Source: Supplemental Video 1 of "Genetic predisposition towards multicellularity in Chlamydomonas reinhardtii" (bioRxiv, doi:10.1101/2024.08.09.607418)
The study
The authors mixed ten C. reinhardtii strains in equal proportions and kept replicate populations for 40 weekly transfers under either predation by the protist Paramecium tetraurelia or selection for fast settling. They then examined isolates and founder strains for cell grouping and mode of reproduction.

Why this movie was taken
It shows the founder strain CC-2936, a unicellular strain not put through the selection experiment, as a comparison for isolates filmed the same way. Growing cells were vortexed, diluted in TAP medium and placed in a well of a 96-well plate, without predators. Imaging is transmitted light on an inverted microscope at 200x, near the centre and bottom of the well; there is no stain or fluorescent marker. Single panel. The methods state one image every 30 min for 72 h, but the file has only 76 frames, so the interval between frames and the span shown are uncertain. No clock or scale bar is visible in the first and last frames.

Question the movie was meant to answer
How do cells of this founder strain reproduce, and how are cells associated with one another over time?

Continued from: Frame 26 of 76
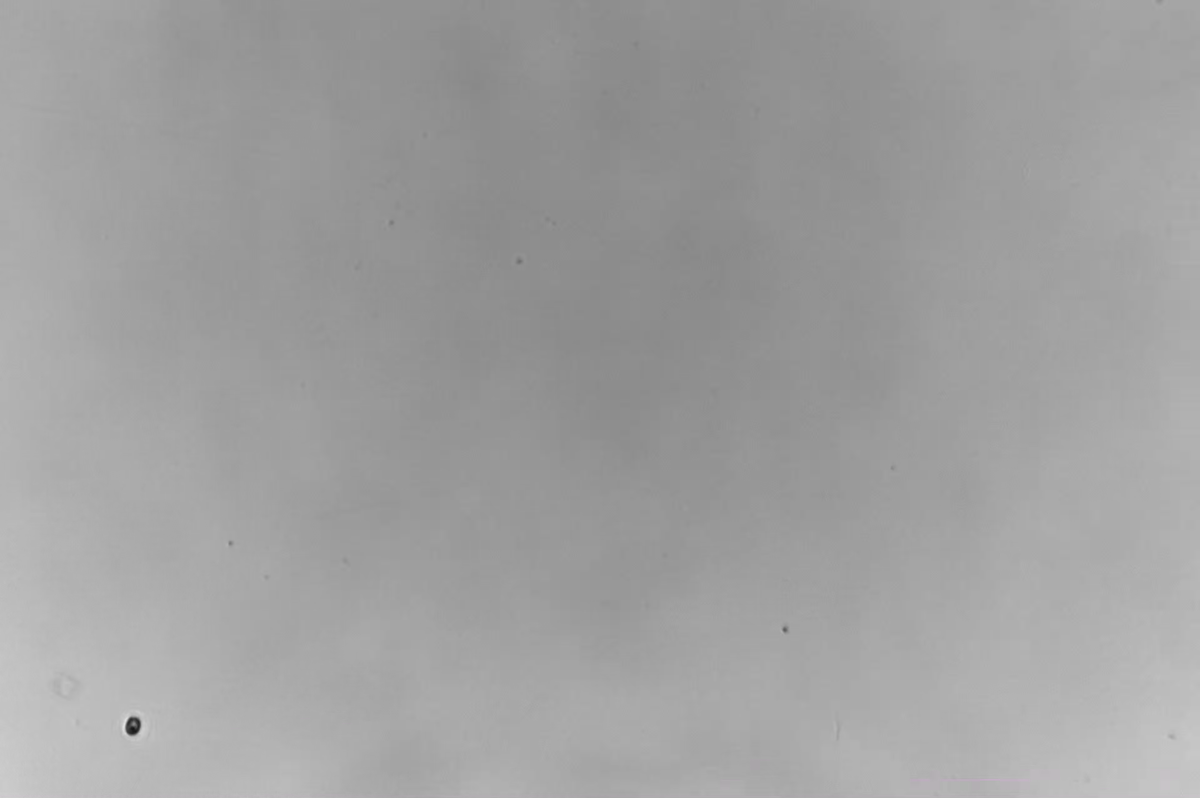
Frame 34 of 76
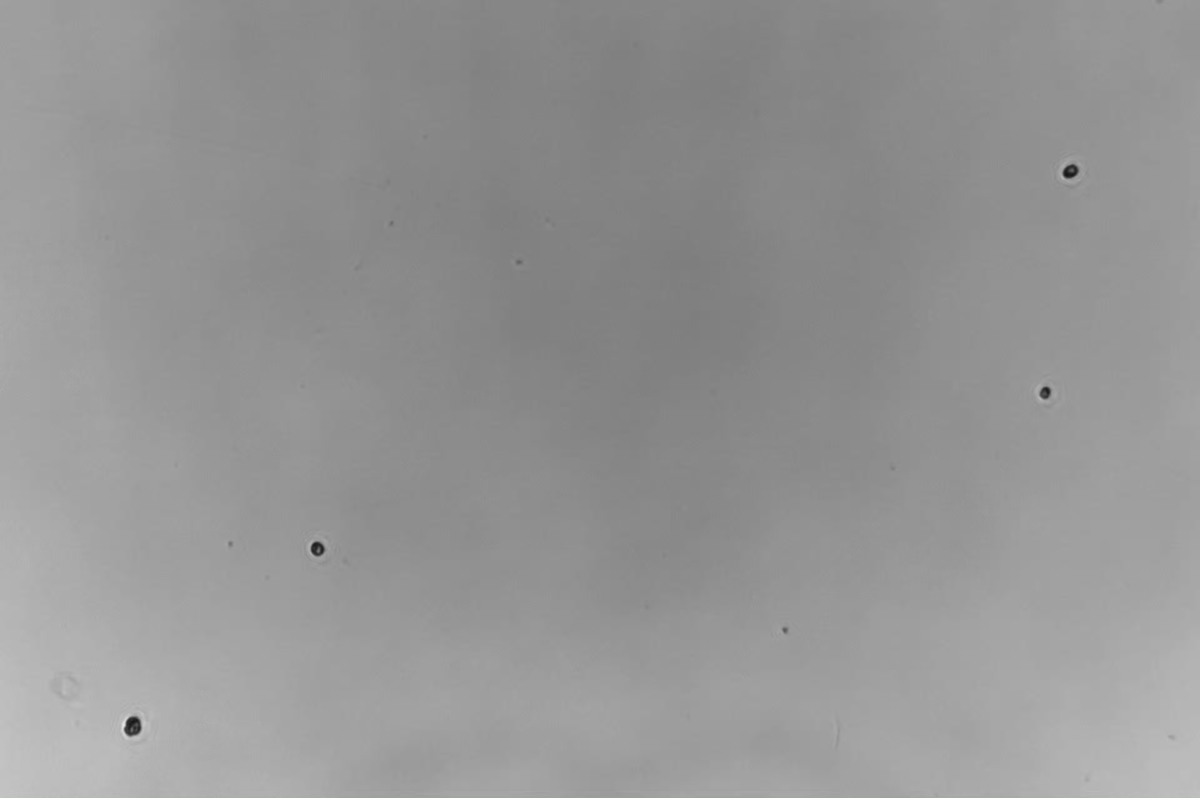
The first settled cell is now dividing where it sits, the first division followed here from a single body. It has enlarged steadily, by about a quarter in outline area since frame 22, as a mother in G1 should. Its interior rearranges in frames 31–32, a waist and a cross-band split it into two parts in frame 33, and by frame 34 it has a lobed outline with several internal parts. No other cell came near, so this fits successive cleavages inside the mother wall, not aggregation; a debris speck stays the same size and contrast, so focus is an unlikely cause. In other work each round takes roughly 30 min (PMC9448001), which suits one step per frame at the stated spacing. A living, dividing cell rules out death or arrest.

Other algae are collecting on the well bottom one at a time. One appears by frame 27, a second by frame 30 and a third by frame 33, and all three stay; another, seen only in frame 31, probably swam on. None appears beside the first cell or touches another, so they were not seen to be born here. More arrivals could mean multiplication elsewhere, or simply that more cells are attaching. Some newcomers are smaller than the first cell, as recently hatched daughters would be, but that is a guess.

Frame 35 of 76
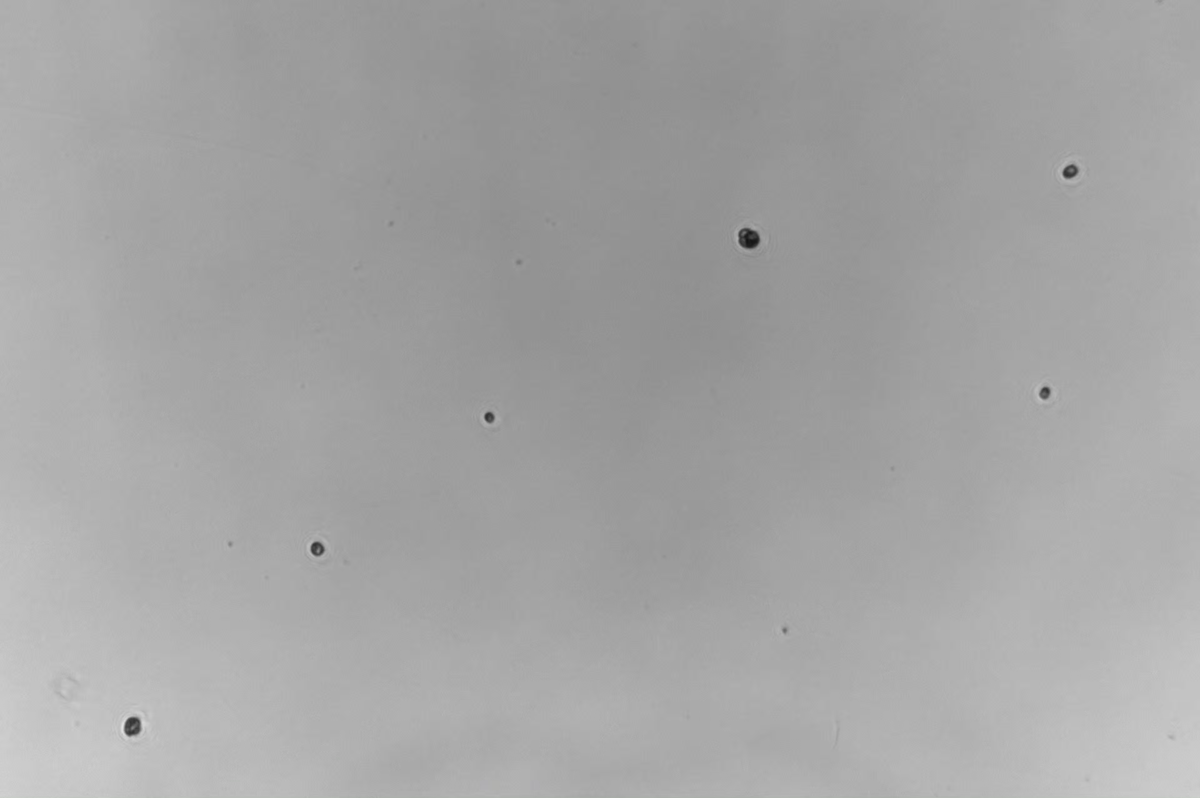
Two more algae have reached the well bottom, and one brings a second sign of reproduction. It is a large, lobed body, clearly wider than the settled single cells, with internal boundaries that suggest several cells packed together. It is probably a mother that has cleaved into daughters still held within her wall. In other work, dividing *C. reinhardtii* lack working flagella, so she could have sunk here from above. The site was empty one frame earlier, so the cleavage itself was not seen, and a few free cells stuck together could look similar. Whether the daughters hatch and part should separate these readings.

The other newcomer is a small, solitary cell, well apart from the cluster, perhaps a recent daughter from elsewhere. The three other single cells stay put without pairing. The first settled cell keeps a notched outline and a paler band running between its parts, so its cleavage persists and was not a brief rotation; no daughter has left it.

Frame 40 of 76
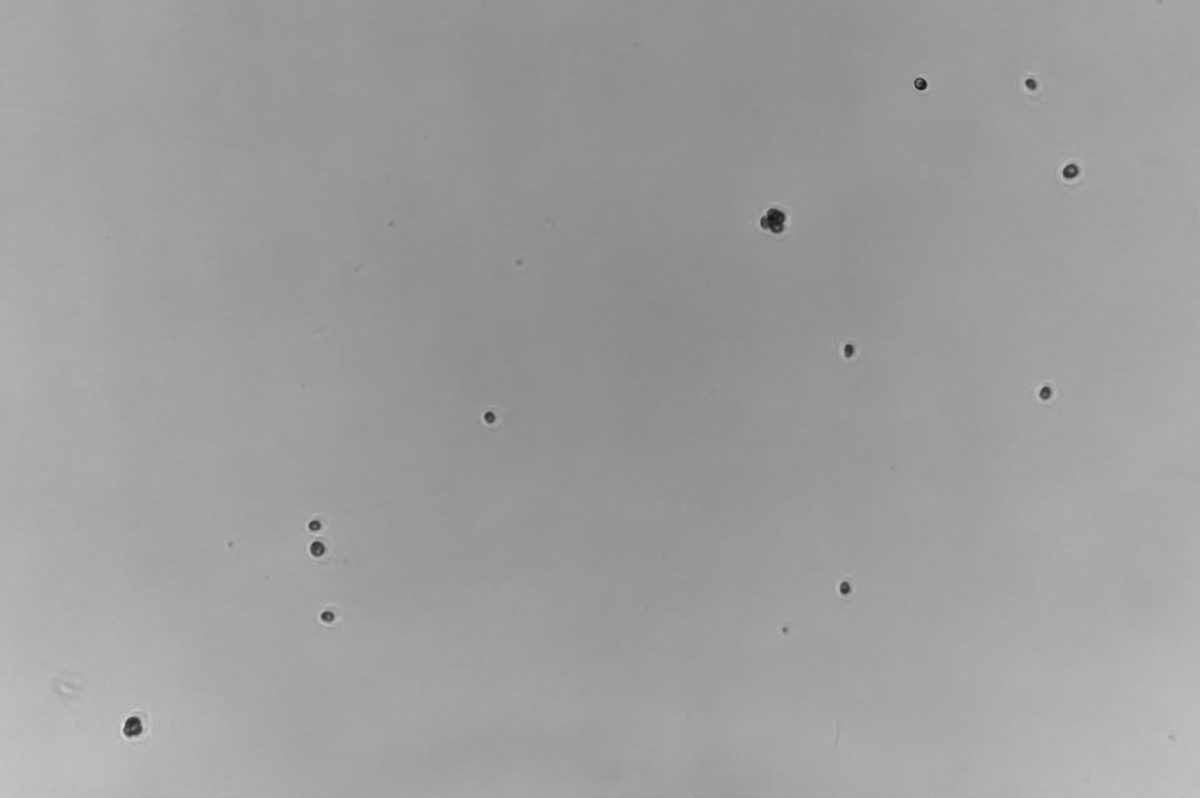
The daughters in the cluster appear to be loosening without dispersing. The compact body of frame 35 drifts by about its own width and becomes more deeply lobed, and by frame 37 it has opened into several rounded cells, probably four or more, which then stay together in one place through frame 40. This supports a mother that has completed multiple fission, with the wall perhaps softening or breaking while remnants or sticky matrix hold the daughters. Rotation of an existing clump of free cells could look similar, and no daughter has yet been seen to leave.

Elsewhere solitary bodies have more than doubled, from five to eleven, with four new ones in frame 40 alone. They appear apart from any parent, so they probably swam in from a growing population. One lies close beside a settled cell that has not shrunk, so it is a neighbour rather than a daughter. The settled cells that stay are enlarging slowly, as in G1. The first settled cell remains cleaved, now with about three visible lobes, and it too keeps enlarging, so its retained daughters are probably alive and growing while still joined.

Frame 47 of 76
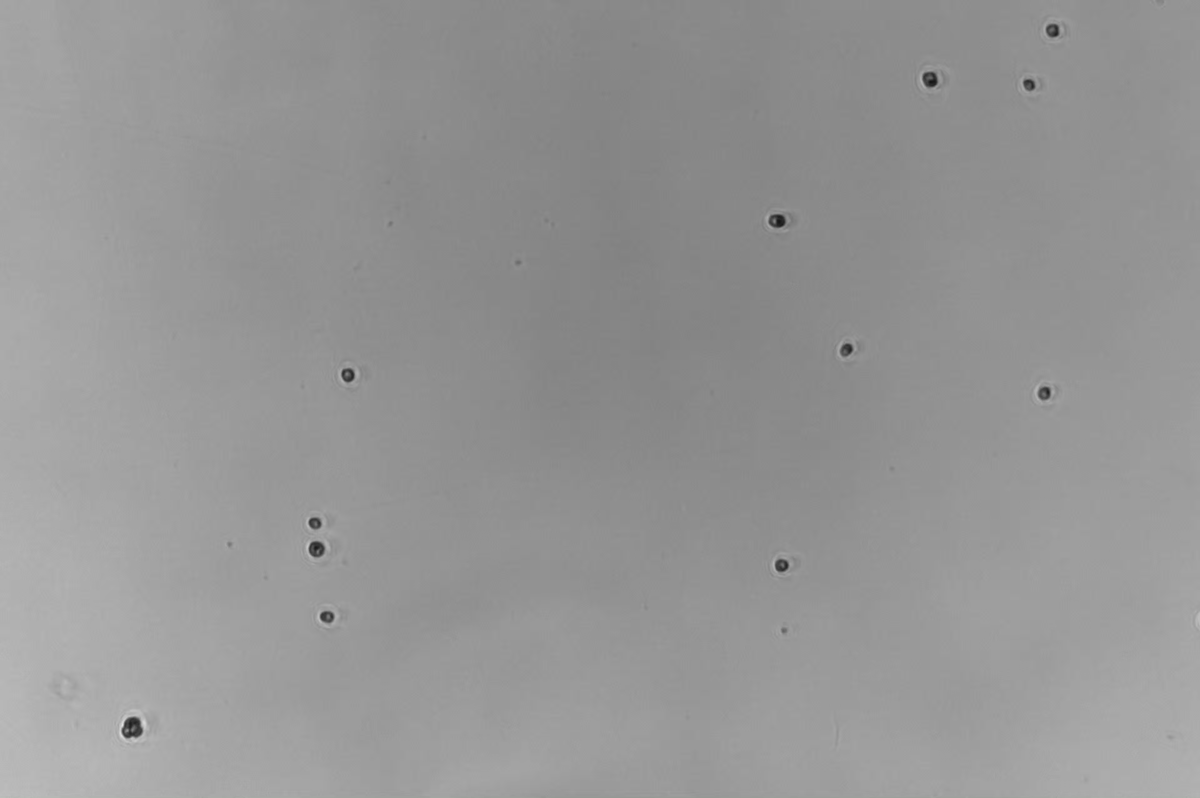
The cluster has come apart, which suggests that CC-2936 cells can separate after reproducing. Its rounded cells are still together in frame 41, but by frame 42 only one compact body remains at the spot. This fits daughters completing hatching, when the enzyme they secrete digests the mother wall, and then swimming off. The departures fell between two images, and no empty wall is resolved. In frame 43 two blurred bodies, at least one of them lobed like a cluster, hang above the focal plane and are gone in the next image. Multicelled groups therefore also drift or swim in the medium, and most of the cluster could have detached as a group. The body left behind is probably one daughter; it turns in place by frame 45 without a jump in size. A separate cell lying near it in frame 43 is gone by frame 44, so it did not stick.

The first settled cell holds its daughters as distinct lobes and keeps enlarging, so they are probably growing while joined.

The number of bodies at the bottom is about the same because departures and arrivals balance. Even a cell attached since frame 27 leaves by frame 44. Settling is therefore often temporary, and a steady count here does not show that growth has stopped.

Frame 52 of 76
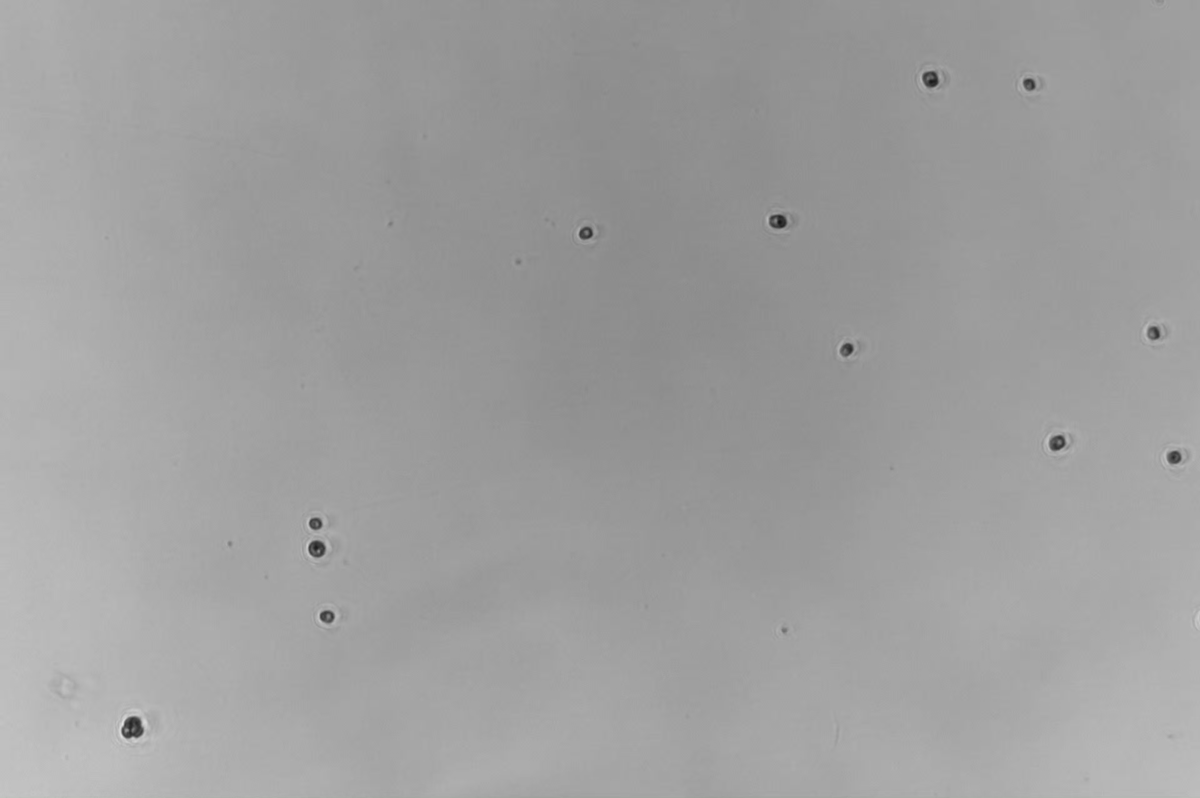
The population keeps turning over as single, separately moving cells, while the first settled cell stays multilobed without releasing daughters. In-focus bodies rise from twelve to fifteen in frame 48, then return to twelve. Eight of the original twelve hold their places, four leave and four arrive, and other visitors come and go between images. That exchange fits swimming cells that attach only briefly, so the count still does not measure growth.

Growth shows instead in the bodies that stay, which enlarge a little over the five intervals. The first settled cell does too, by about 8% in outline area, and keeps its three visible lobes throughout. It was a single cell before it cleaved, so this is a mother's brood rather than a clump, with perhaps a fourth daughter hidden beneath. The daughters are probably growing in G1 while still joined, so failed or delayed hatching has not stopped them.

In frame 50 a small cell lies beside a larger newcomer, close to where a settled cell had been. It is gone by frame 51, so neither division nor lasting attachment is shown. A blurred, lobed group above the focal plane in frame 48 again hints at clusters in the medium, but it disappears by the next image.

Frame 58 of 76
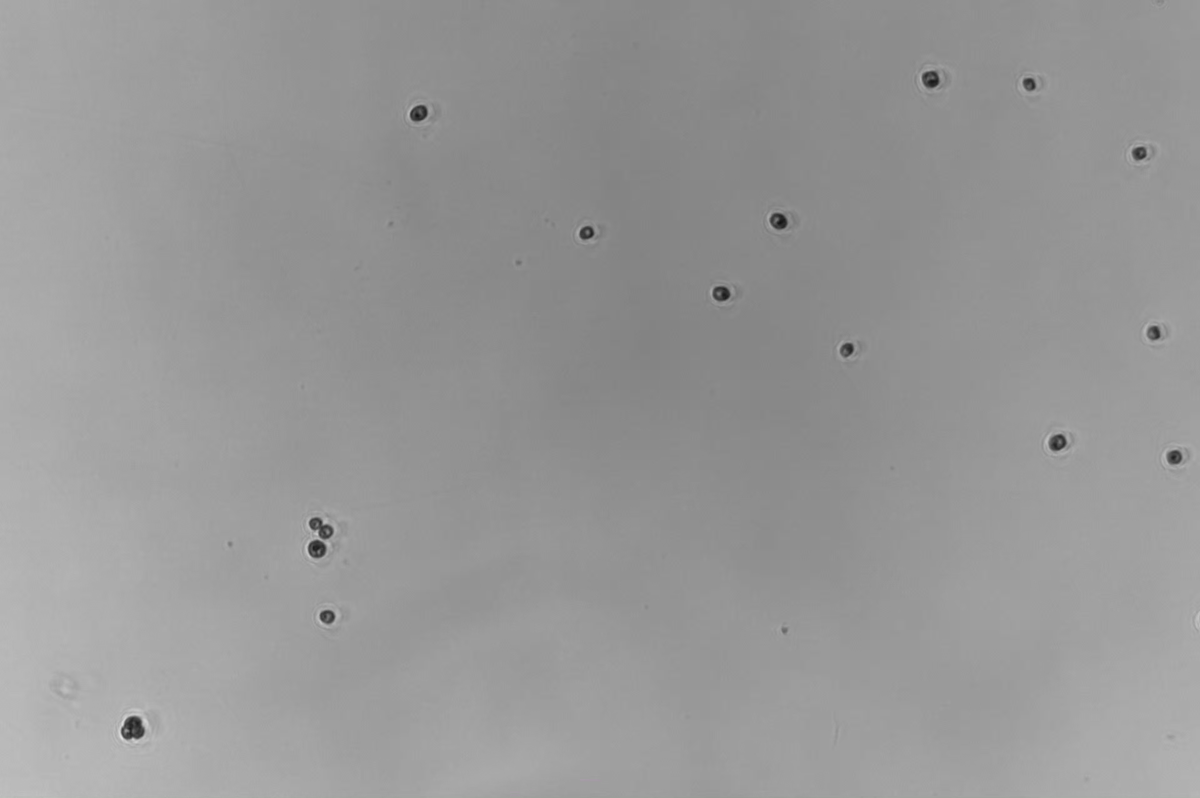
Separate algae keep gathering on the well bottom, and this time they stay. All twelve bodies from frame 52 hold their places, and four more settle: one by frame 54, one by frame 55 and two by frame 57. The brisk exchange of the last interval has therefore given way to retention, perhaps because the cells are attaching more firmly or resorbing their flagella. The settled cells continue to enlarge, so they are growing where they sit.

The frame 55 arrival lodges against a small settled cell and close to its larger neighbour, making a loose trio that lasts through frame 58. The small cell has neither moved nor shrunk, so the newcomer probably swam in rather than budding off by division. The trio's unequal sizes also fit chance contact better than sisters from one multiple fission, though division between images is not excluded.

The first settled cell shows more distinct, rounded lobes and has grown by about a tenth in outline area, as living daughters held together would. None has left, so hatching remains delayed or has failed.

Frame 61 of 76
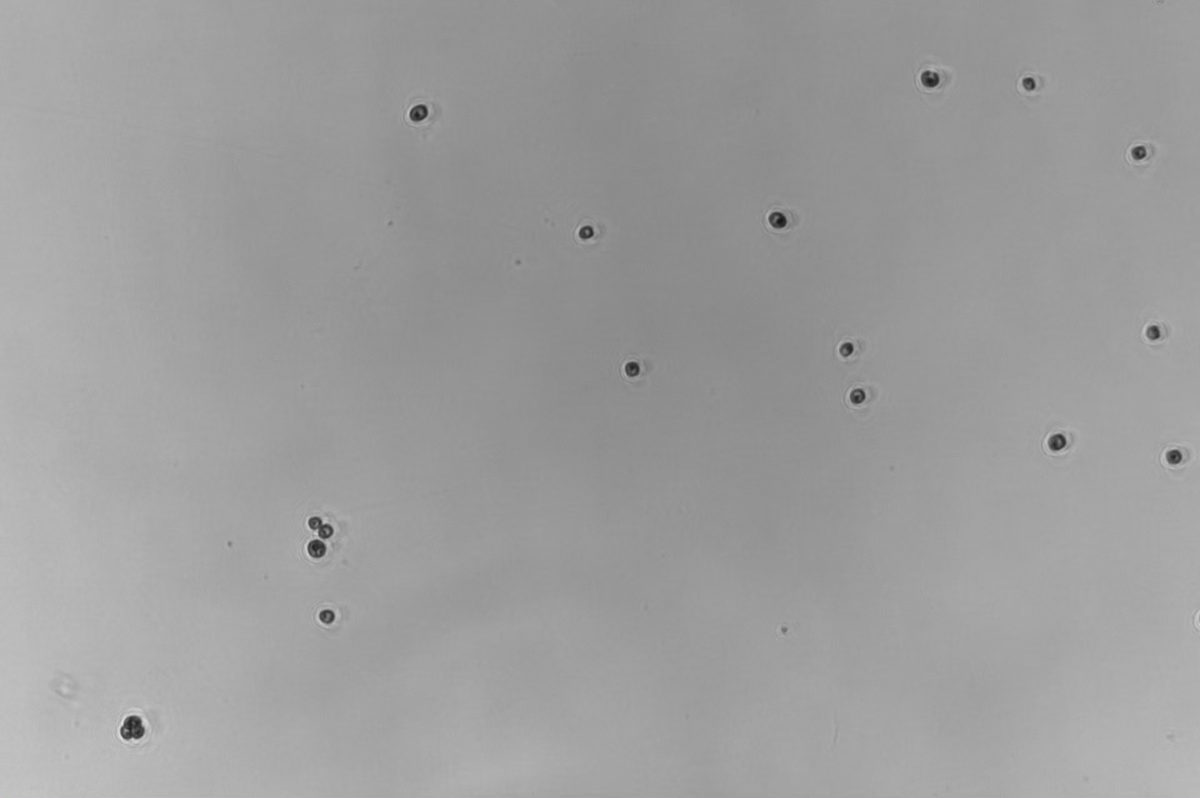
The algae are still mostly staying attached, but individual cells can still let go. One solitary cell is gone by frame 59, leaving no sister cells or visible empty wall, so it probably swam off whole rather than dividing and hatching. Single cells then settle in frames 60 and 61, bringing the total from sixteen to seventeen. Both look about a tenth or more smaller than the departed cell, so they are probably different cells, though orientation could mislead. Either way, so small a gain is weak evidence for multiplication.

The frame 60 arrival stops a short gap from a settled cell that has not shrunk, which fits a swimmer landing nearby better than a daughter released there. The loose trio keeps its arrangement and unequal sizes, so its contact is now lasting, perhaps because each cell adheres to the plastic rather than to its neighbours.

The first settled cell remains a compact, lobed body with no daughter leaving, and it is still enlarging. Its long hold favours delayed or failed hatching of daughters that are nevertheless alive and growing.

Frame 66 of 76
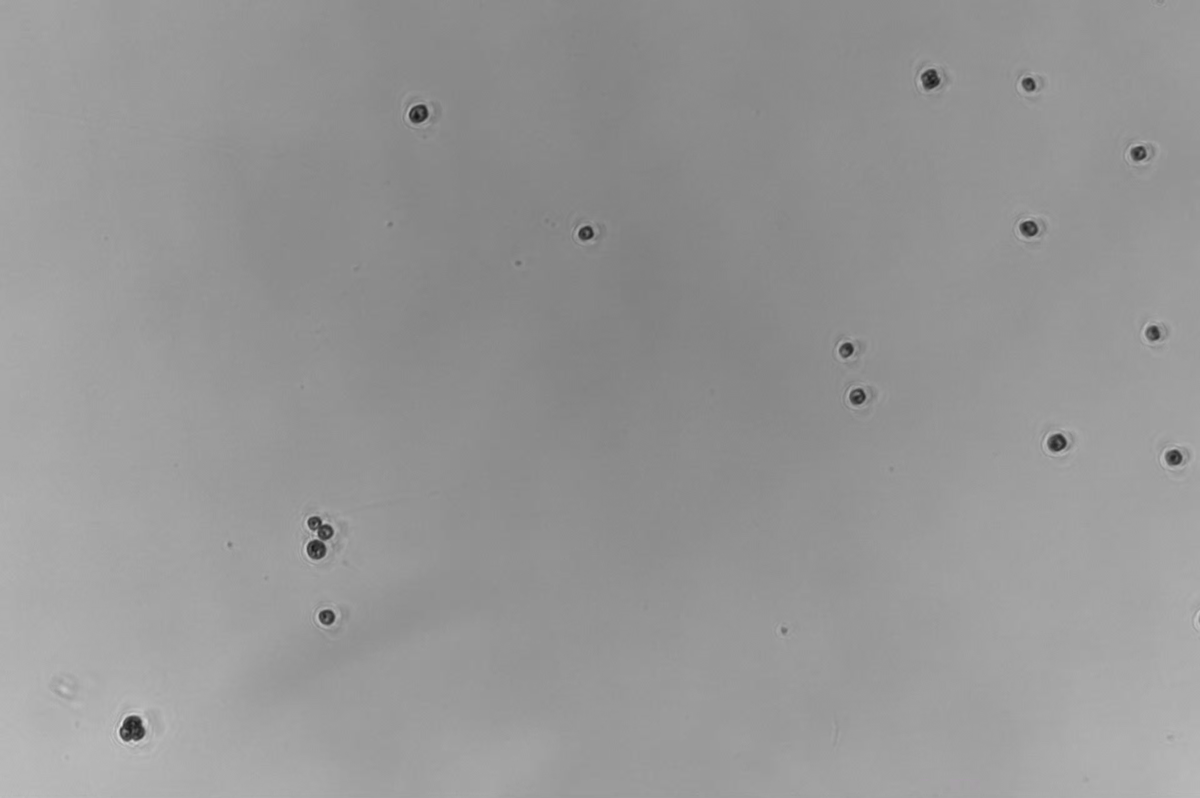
A second settled alga now divides where it sits, in the clearest sequence of cleavages so far. The large cell at the upper right edge of the group, which had been enlarging as a single body, is rounded with a bright centre and a slight dent in frame 61. It is two-part in frames 62–63, three-lobed in frame 64, and squarish with about four parts by frames 65–66. No neighbour joined it, so this fits two quick rounds of cleavage inside the mother wall better than aggregation. In other work, successive divisions in *C. reinhardtii* take roughly half an hour each (PMC9448001), which suits the stated spacing. No daughter has left.

Two other singles depart without visible sisters or empty walls, probably swimming off whole. One is gone by frame 63. The other, gone by frame 65, is the body left behind when the cluster broke up in frame 42: it had enlarged without dividing, as a single daughter in G1 would. One cell arrives in frame 63 and looks larger than the first leaver, so it is probably a different cell; seventeen bodies become sixteen. The trio and the lobed first settled cell keep their arrangement while enlarging, so the latter's daughters still grow without hatching.

